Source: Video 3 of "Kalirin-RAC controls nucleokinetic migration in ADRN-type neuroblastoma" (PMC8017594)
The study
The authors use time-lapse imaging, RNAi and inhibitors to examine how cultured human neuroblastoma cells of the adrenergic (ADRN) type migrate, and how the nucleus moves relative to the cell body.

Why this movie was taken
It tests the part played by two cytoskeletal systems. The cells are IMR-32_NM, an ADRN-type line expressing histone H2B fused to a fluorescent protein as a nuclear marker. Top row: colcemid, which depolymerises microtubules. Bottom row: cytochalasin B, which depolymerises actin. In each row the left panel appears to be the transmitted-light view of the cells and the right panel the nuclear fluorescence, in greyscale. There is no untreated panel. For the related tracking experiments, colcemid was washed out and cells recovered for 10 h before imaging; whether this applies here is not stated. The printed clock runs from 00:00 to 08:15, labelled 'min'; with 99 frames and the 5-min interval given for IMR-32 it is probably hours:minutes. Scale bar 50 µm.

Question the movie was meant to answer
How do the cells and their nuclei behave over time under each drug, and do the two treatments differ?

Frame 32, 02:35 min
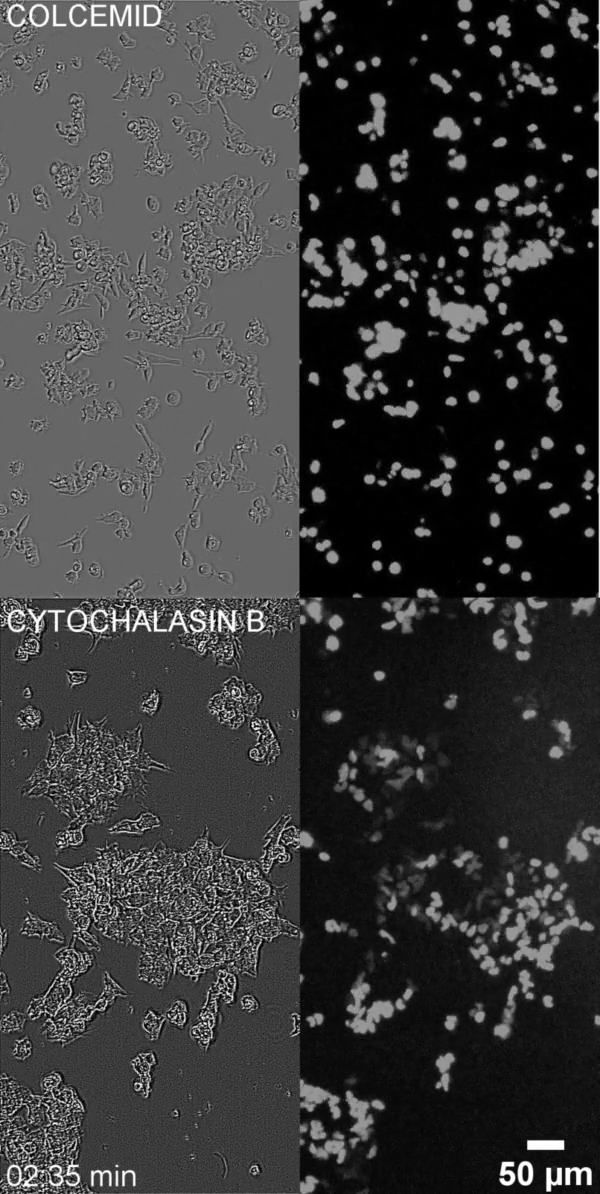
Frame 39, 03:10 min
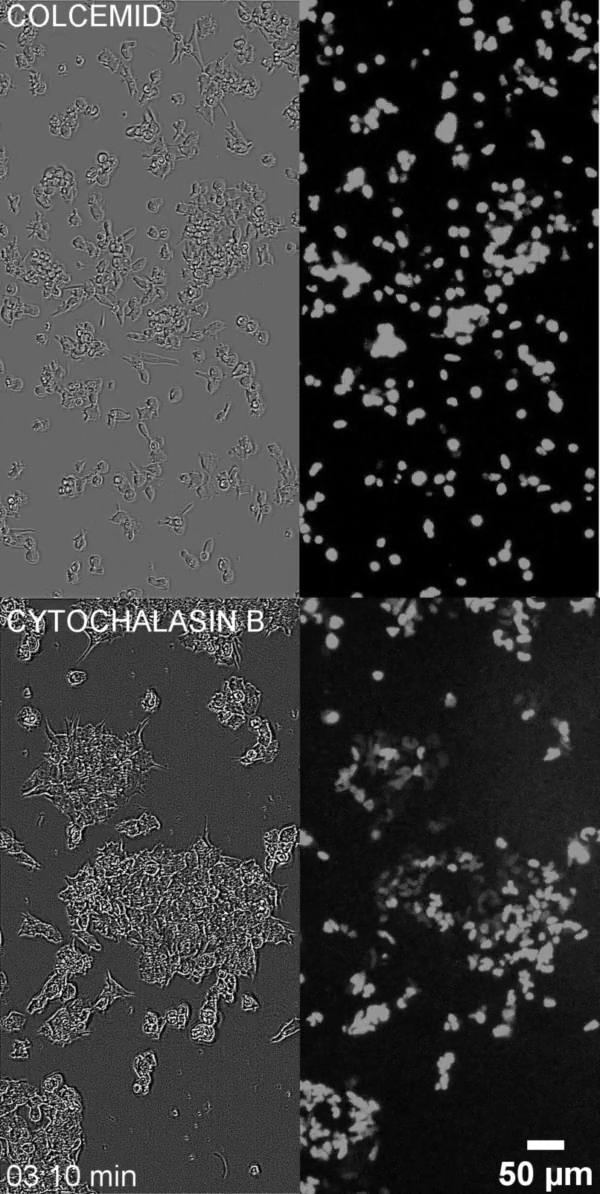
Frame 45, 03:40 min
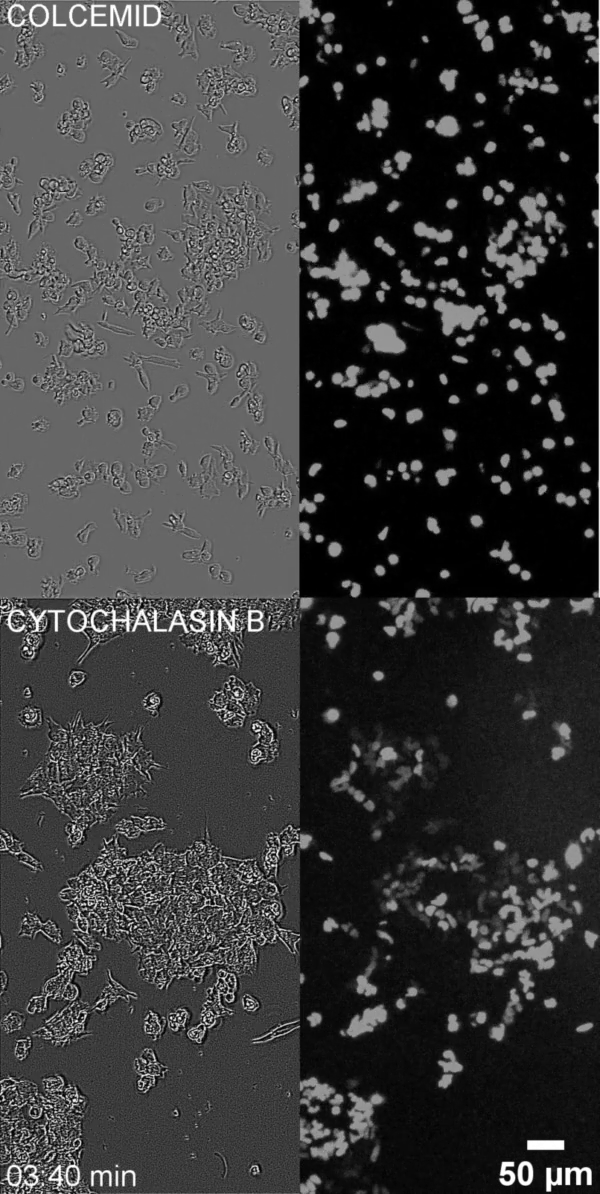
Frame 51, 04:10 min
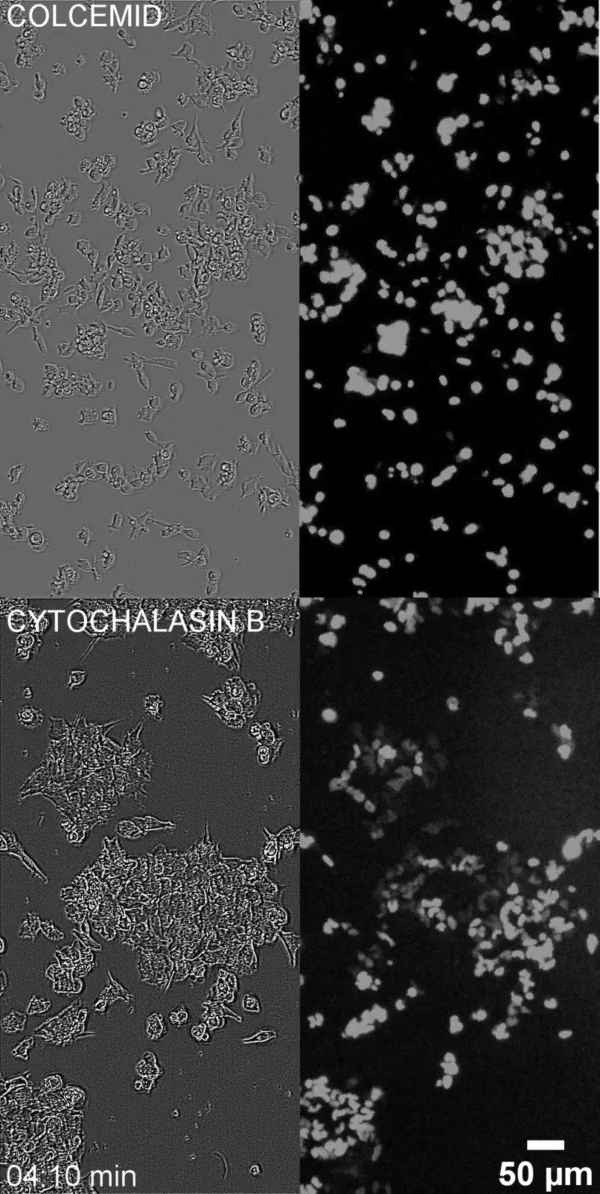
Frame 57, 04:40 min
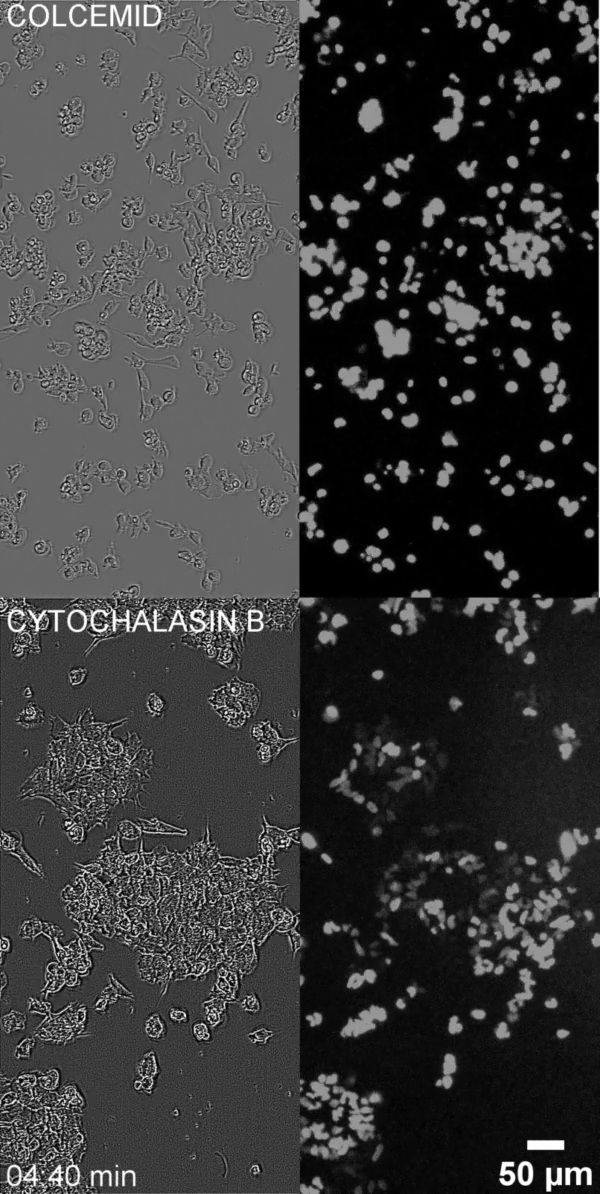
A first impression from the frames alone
A nucleus is drawn into a thin streak, carried out of a mass, then becomes compact and is carried back. Seen: a weakly H2B-positive nucleus leaves the right-hand mass inside a very thin spindle cell, stretches to about 30 µm by 03:40, is a compact oval by about 03:55 and returns toward the mass by 04:10-04:40. A similar tail-like nucleus beside the left mass (frames 15-20) also regains an oval shape. Established: nuclei in tight spaces can deform elastically, and actomyosin can pull or squeeze them. Inference: the nucleus is unusually soft and the pull can switch from one cell end to the other without intact microtubules, so microtubule motors may not be needed for stretching or reversal. The weak signal fits chromatin spread in a thin cell or low expression. It may be the clearest case of nuclear shuttling separate from net migration.

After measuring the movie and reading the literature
One nucleus stretches, rounds up, then changes ends
In a dish labelled as treated with a microtubule drug, the nucleus of one neuroblastoma cell doubled in length, became compact again within about 20 minutes and slid towards the other end of the nearly stationary cell before the cell reversed, but a nucleus in one untreated cell of the same line also stretched and recovered, and the drug may have been washed out.

What cannot be settled comes first: nothing in the movie shows tubulin, actin or myosin, and it is not stated whether colcemid was still present. Any claim about which force moves this nucleus is untested.

The event itself is real, in one cell. In the field labelled colcemid, a small nucleus inside a spindle cell lengthens from 19 µm (f37) to 34 µm (f45), about 6 µm wide, and is a 16 µm oval by f49, 20 min later at 5 min per frame. The streak lies inside a single cell outline. Integrated H2B signal is 22-31% lower when stretched, depending on threshold; this fits a thin object under a clipped display but does not prove identity. The track is continuous except f38-40, where the nucleus touches the mass.

The most informative part is the order of events, seen once. Between f45 and f49 both cell ends stay nearly still (x 97-135, then 97-132), yet the nuclear centroid shifts about 17 µm, from 0.34 to 0.70 of the cell length, chiefly by retraction of its leading end. Only from f51-52 does the cell crawl back.

Two corrections: the cell was earlier tethered to the left mass (f19-28) and detached at f29, so it was not simply drawn out of the right mass; and the second example at frames 15-20 is the same cell.

The mechanistic reading is not supported. In Video 1 one untreated IMR-32_NM cell stretches its nucleus from 10 to 26 µm, is back to 9 µm six frames after the start, turns back, and does it again at f96. The caveat is that Video 1's nucleus is a painted mask whose area doubles and halves, and the order of nuclear and cell reversal was not measured there. Still, a reversible two-fold stretch does not need the drug. The Fig S1E legend also reports washout and 10 h recovery for the tracking experiment.

The paper describes leapfrogging and deforming nuclei in untreated cells but says colcemid 'prevented nuclear migration'; this single cell is an exception to that wording. Elsewhere, 15-26% of glioma cells still oscillate in nocodazole, and stretched nuclei recoil in confined fibrosarcoma cells.

Conclusion: one well-documented example of familiar nuclear behaviour (about 70%). It would matter more only if microtubules were shown to be absent in several such cells.

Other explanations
1. Microtubule-independent actomyosin stretching and reversal (first reader): about 0.12. For: panel label; in 1 cell the nucleus clearly moves within the cell; the paper reports fewer elongated nuclei and less movement in colcemid, so the drug had a lasting effect. Against: washout and recovery in the tracking experiment; no tubulin image; 1 untreated cell stretches its nucleus as much.
2. Two nuclei exchanged, chromatin thread or overlying cell: about 0.05. For: three frames (38-40) without segmentation; integrated signal 22-31% lower when stretched. Against: continuous track otherwise, streak within one spindle outline.
3. Passive thinning of the nucleus with the cell, no pull: about 0.13, overlapping the best explanation. For: both lengthen together. Against as a full account: the nucleus compacts in f46-49 while the cell extent only falls from 38 to 35 px (cell area does fall from 421 to 308 px).
4. Unusually soft nucleus specific to this cell or drug: within rival 1 or below 0.05. Against: similar fold stretch in untreated Video 1.

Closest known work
Nearest opened: PMC8017594 (source; opened): leapfrogging and deforming nuclei in untreated cells of the same line; differs in saying colcemid prevents nuclear migration.
Nearest elsewhere, PMC3972233 (opened, passages read): auto-reverse nuclear oscillation in glioma cells on lines; 26% (C6) and 15% (U87) of cells still oscillate in 10 nM nocodazole against about 50% in control; turning of nucleus and centrosome starts with the nucleus. Same: back-and-forth nuclear movement, reduced but not abolished by a microtubule drug. Differs: patterned substrate; no two-fold nuclear stretch in the passages read.
PMC6627020 (opened, passages read): deformed nuclei recoil and round up as HT1080 cells leave 3D pores. Differs: confined, no microtubule drug.
PMC8015250 and PMC7080992 (abstracts only): microtubule-independent nuclear movement in yeast; review of forces on neuronal nuclei.
Left as new: one example, in a colcemid-labelled IMR-32_NM field, of stretch, compaction and end-to-end shift before reversal.

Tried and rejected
Automatic search for stretch-and-recover tracks: 2 weak hits in colcemid, none in Video 1, but it missed the known case in both movies, so its negative does not count and no event rate can be given. Anaphase search to test microtubule recovery: 2 candidates, neither convincing, no positive control; uninformative. 'Largest yellow object' track in Video 1 jumped between cells; replaced by a region-restricted track. Cell-tip segmentation is usable only in about f43-49 (f44 merged with a neighbour). Step-size comparison between movies is biased to slow nuclei and unused. Swapped panel labels: the fields resemble the matching panels of Fig S1D, so no support.

